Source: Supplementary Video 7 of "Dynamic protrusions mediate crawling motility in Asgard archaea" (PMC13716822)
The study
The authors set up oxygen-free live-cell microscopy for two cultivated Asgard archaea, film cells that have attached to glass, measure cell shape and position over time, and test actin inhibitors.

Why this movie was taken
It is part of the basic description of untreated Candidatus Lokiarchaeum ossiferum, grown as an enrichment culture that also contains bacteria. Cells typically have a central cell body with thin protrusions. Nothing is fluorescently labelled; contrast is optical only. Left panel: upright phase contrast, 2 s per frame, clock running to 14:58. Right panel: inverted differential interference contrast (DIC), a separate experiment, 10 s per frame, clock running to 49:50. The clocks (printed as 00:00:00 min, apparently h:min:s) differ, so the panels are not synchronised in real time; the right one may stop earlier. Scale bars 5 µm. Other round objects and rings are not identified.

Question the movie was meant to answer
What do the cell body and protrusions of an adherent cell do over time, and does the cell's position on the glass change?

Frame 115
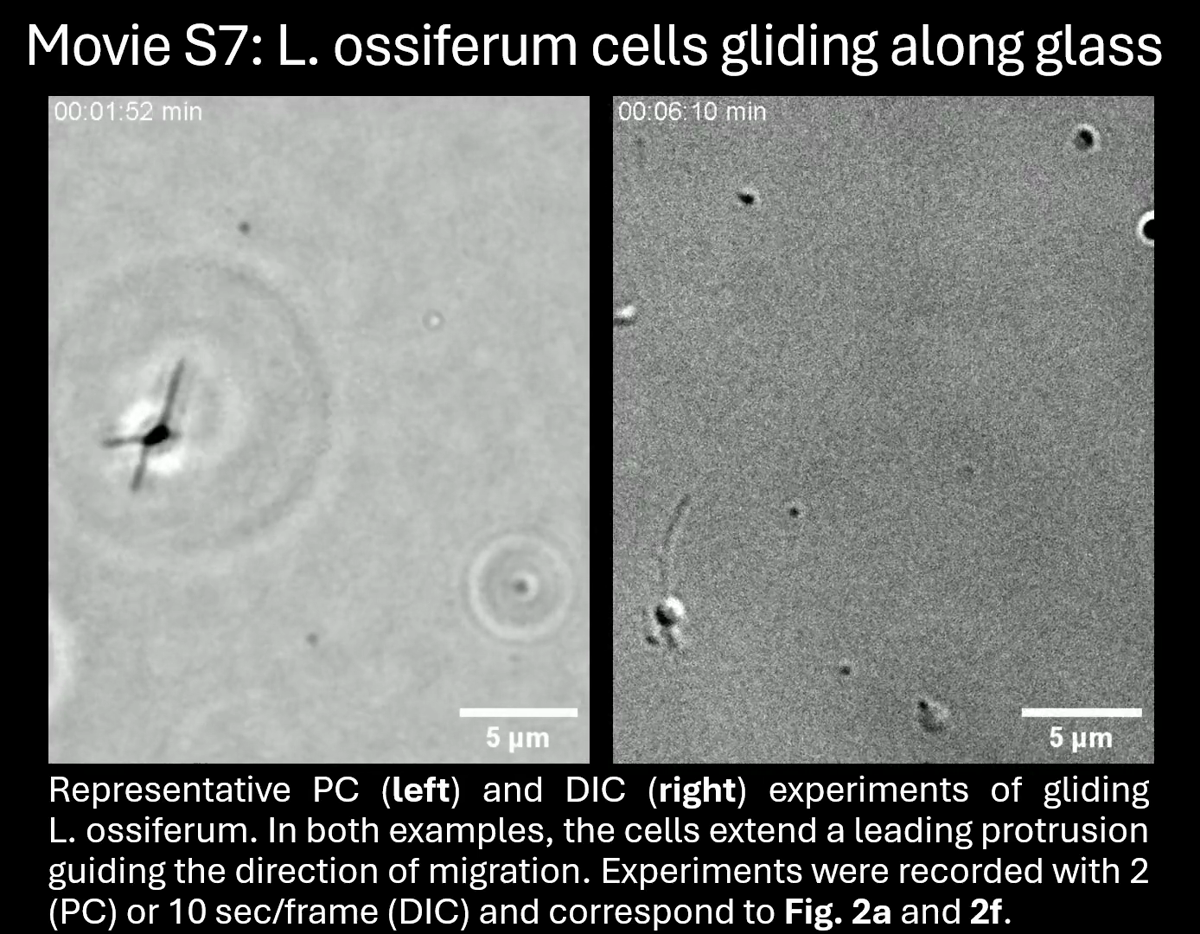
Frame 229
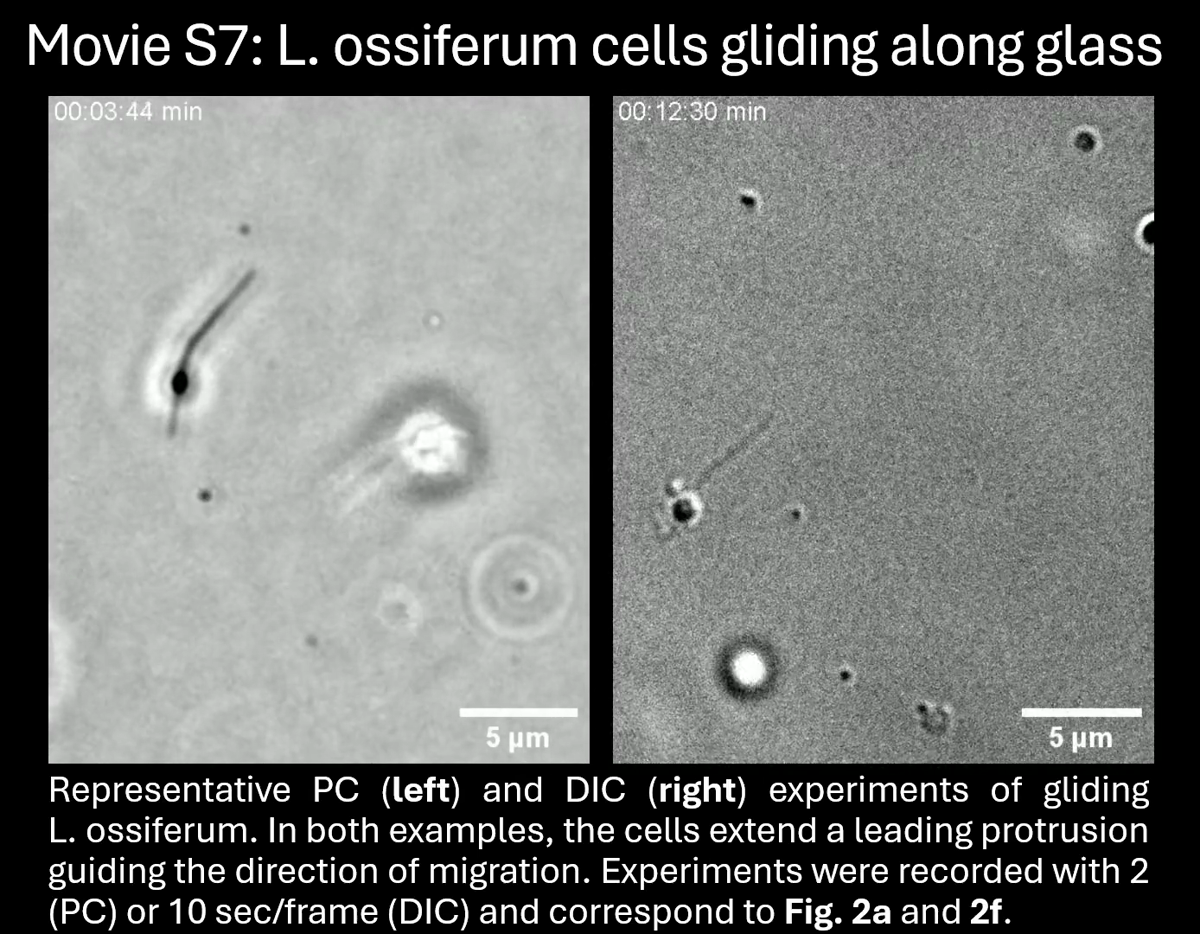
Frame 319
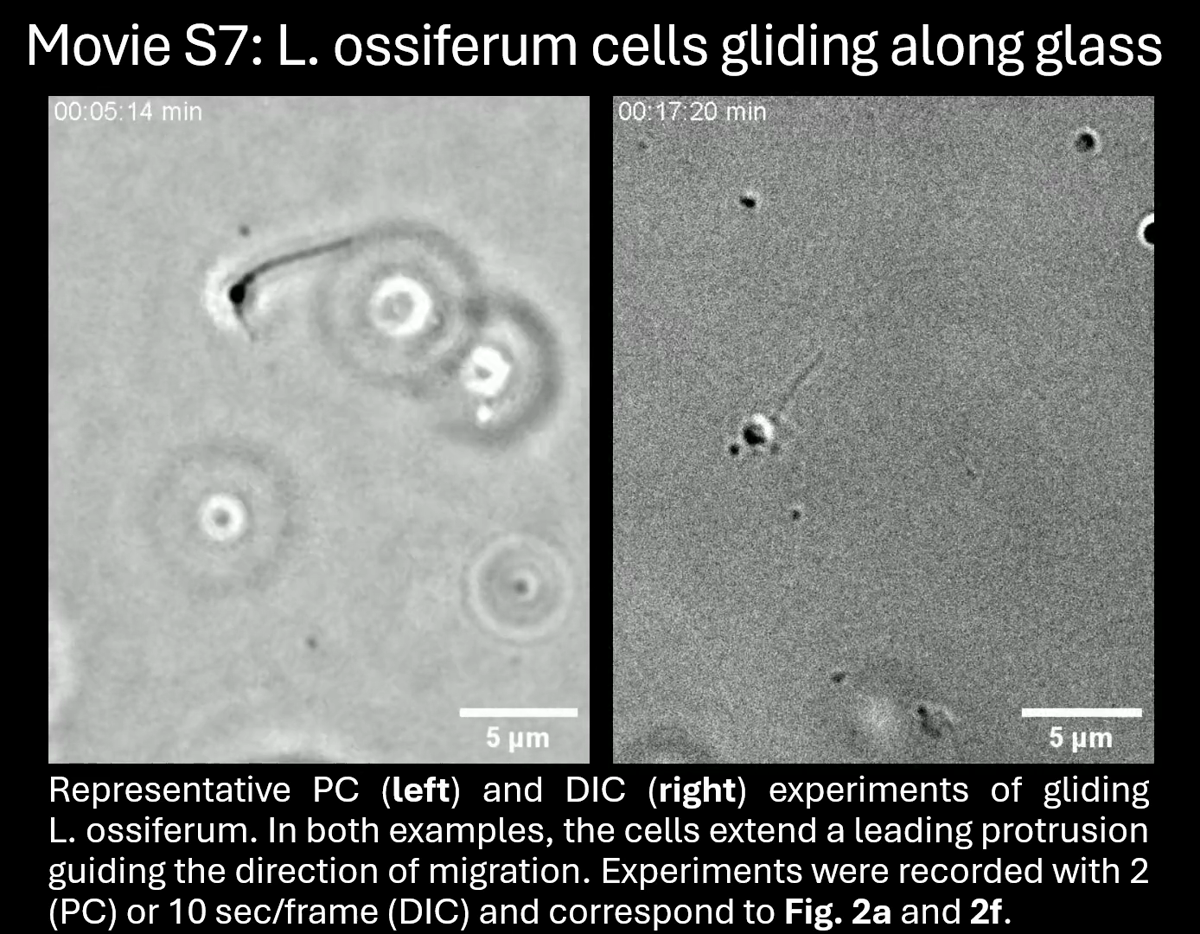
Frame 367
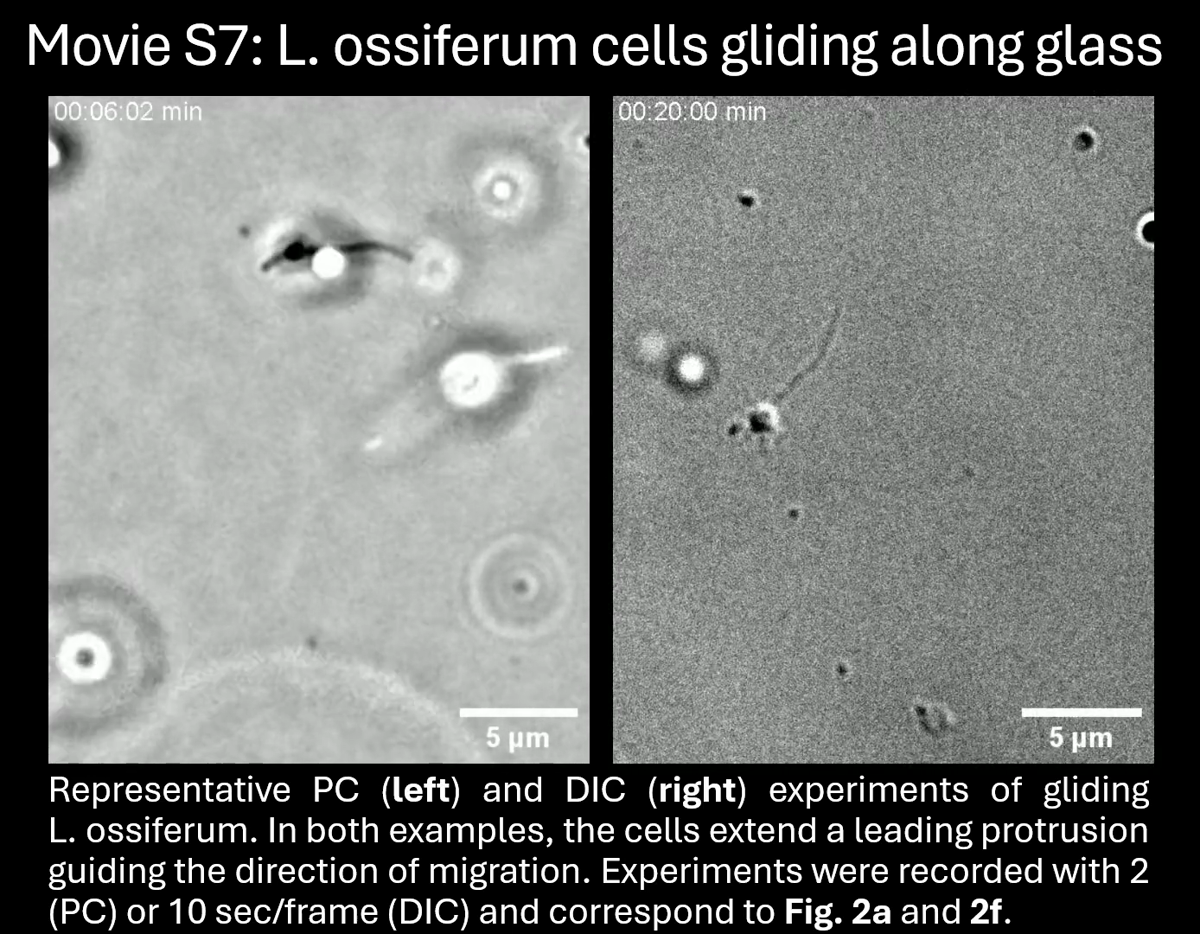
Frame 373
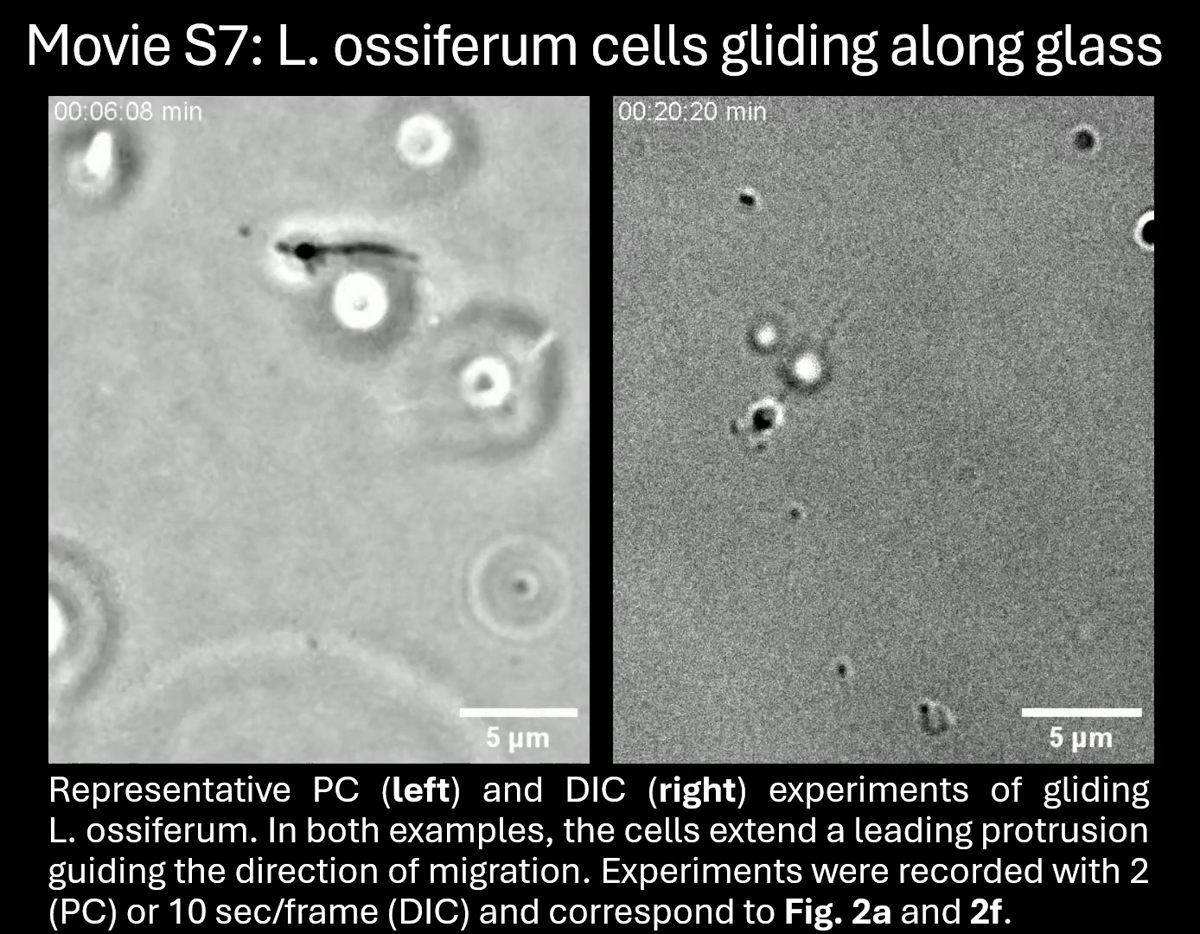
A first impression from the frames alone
Asgard archaeal cells crawl over glass behind one leading protrusion: the arm extends and bends first, then the body follows. Seen: in both independent experiments one arm lengthens while the body is nearly still. The body then moves along that arm, with the tip either nearly fixed (DIC 5:00-5:20 and 9:20-10:20) or still advancing (phase contrast 12:24-14:16). Net displacement is about 16 µm in 15 min and 31 µm in 50 min, while small neighbours stay fixed and floating particles drift in various directions. Inference: this is active, protrusion-guided surface motility with a polarised front, resembling the extend-grip-pull cycle of some eukaryotic cells. Established: these archaea have Lokiactin filaments in body and protrusions. If actin powers the motion, protrusion-led crawling could predate eukaryotes, but the movie shows no mechanism.

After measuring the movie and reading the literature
Asgard archaeal cells crawl behind a leading arm
Two single archaeal cells on glass (2 of 2) move broadly toward the side where one long thin arm points, sometimes in sudden hops, but a general rule that the arm acts first did not hold up when tested, and arm-led crawling is already the main result of the source paper.

The tests that mattered most came out against the reader's strongest words. If an arm acts first and the body follows, body heading should match the arm's earlier direction better than its later one. In the phase-contrast cell it does not: the difference between 39 s earlier and 39 s later is 0.05, with an interval from -0.16 to 0.27. In the DIC cell, tip speed does not predict body speed in the next minute (r = -0.18, n = 19). Killed cells and tip adhesion cannot be tested here, and the swinholide movie was not decisive.

What remains is real. Two of two cells relocate. The phase-contrast body moves 16.3 µm net on a looping 35.9 µm path, against 0.64 µm of substrate drift. The DIC body moves 24.8 µm by frame 555; the reader's 31 µm could not be confirmed. In phase contrast, heading aligns with the long arm (cosine 0.58 against a time-shift null of -0.12 ± 0.15). The DIC cell twice lengthens its arm by about 2 µm while the body moves under 1 µm. In 2 of 4 checked body advances the body hops 2 µm while the tip moves 0.6-0.8 µm; the other two do not show this pattern. A floating cell touches the body at one of those two hops. A longer arm goes with more advance in the following minute (r = 0.47, p 0.037), but this was one of four tests.

I first thought the tip advanced at a constant rate regardless of the body. That came from one 85-s stretch. Three of seven phase-contrast windows are slow, and DIC tip speed varies by half, so I withdraw it.

Biologically, these two cells crawl with one long arm at the front. Whether the arm drives the body or merely shares its polarity is open, and a regular extend-grip-pull cycle is not shown. Grip, tension and actin force are untested in this movie; actin dependence rests on the paper's inhibitor titration.

None of this is new in kind. The paper's title states it, its text says persistent cells follow a single protrusion, and Extended Data Fig. 2h tests alignment in 19 cells. The authors call that alignment a weak bias, and a referee had described slow gliding plus sudden displacements. Figure images were not available, so these were judged from text and legends. Persistent cells are rare, 6 of 117. What is left is a small point: one cell labelled as gliding also shows two pull-like hops.

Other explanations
1. Stage drift: excluded as main cause; 0.64 µm in PC, a few pixels in DIC. <0.02.
2. Flow: unlikely; the PC cell reverses direction and a second adherent cell stays put. Floaters were not tracked, so a flow test is missing. 0.05.
3. A floating cell knocks the body: possible for the 5:10 hop, where a bright particle lies against it; none touches at 9:30. With only 2 clear hops this leaves 1 of 2 free of it.
4. Gliding, the paper's label for this DIC cell: fits the creep (median 0.17 µm per 10 s) and the absent lead; does not fit the two hops. 0.6 as the dominant mode.
5. Simple polarity: arm and body share a lasting axis, so they align without either driving the other. Fits the null lag; not excluded. 0.4.
6. Pushing from behind: the paper found little evidence; I did not test rear arms separately. 0.05.
7. Tracking error: likely for the steps at 230-240 s; excluded by eye for the two main hops.

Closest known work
Nearest opened: PMC13716822, the source: same cells, same movie, same claim. What is left as new: a null lag test in two cells and two pull-like hops in a cell the paper labels gliding.
PMC9834061 (opened at passages): Lokiactin filaments in body and protrusions of L. ossiferum; dynamics proposed, no motility in the passages read.
Abstracts only, not opened: PMC11178785 (pilus-driven twitching in Sulfolobus, different machinery); PMC3212573 (amoeboid walking and gliding); PMC7490296 and PMC11790904 (neurons extend a leading process, then the body jumps).

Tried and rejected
- Constant tip speed: one 85-s PC stretch fitted 3.14 µm/min, R2 0.998, but across 7 PC windows 4 gave 2.5-3.1 and 3 gave 0.34, 0.99 and 1.60 µm/min; DIC tip speed varies by 52% (range -0.17 to 1.68 µm/min), body 83%. Windows overlap and use automatic tips. Rejected.
- Arm leads body: rejected as a measurable rule.
- Arm texture as a test of a stationary shaft: inconsistent shifts, 0-28 px; no conclusion.
- Swinholide movie as control: main cell moves 4.2-11.8 µm per 5 min, most tracked bodies at all doses under 3 µm, low doses included; values of 3.79 and 6.39 µm at 50 and 500 ng/ml look like tracker hops to floaters. Not an independent test of actin.
- DIC tip after 22 min could not be followed.

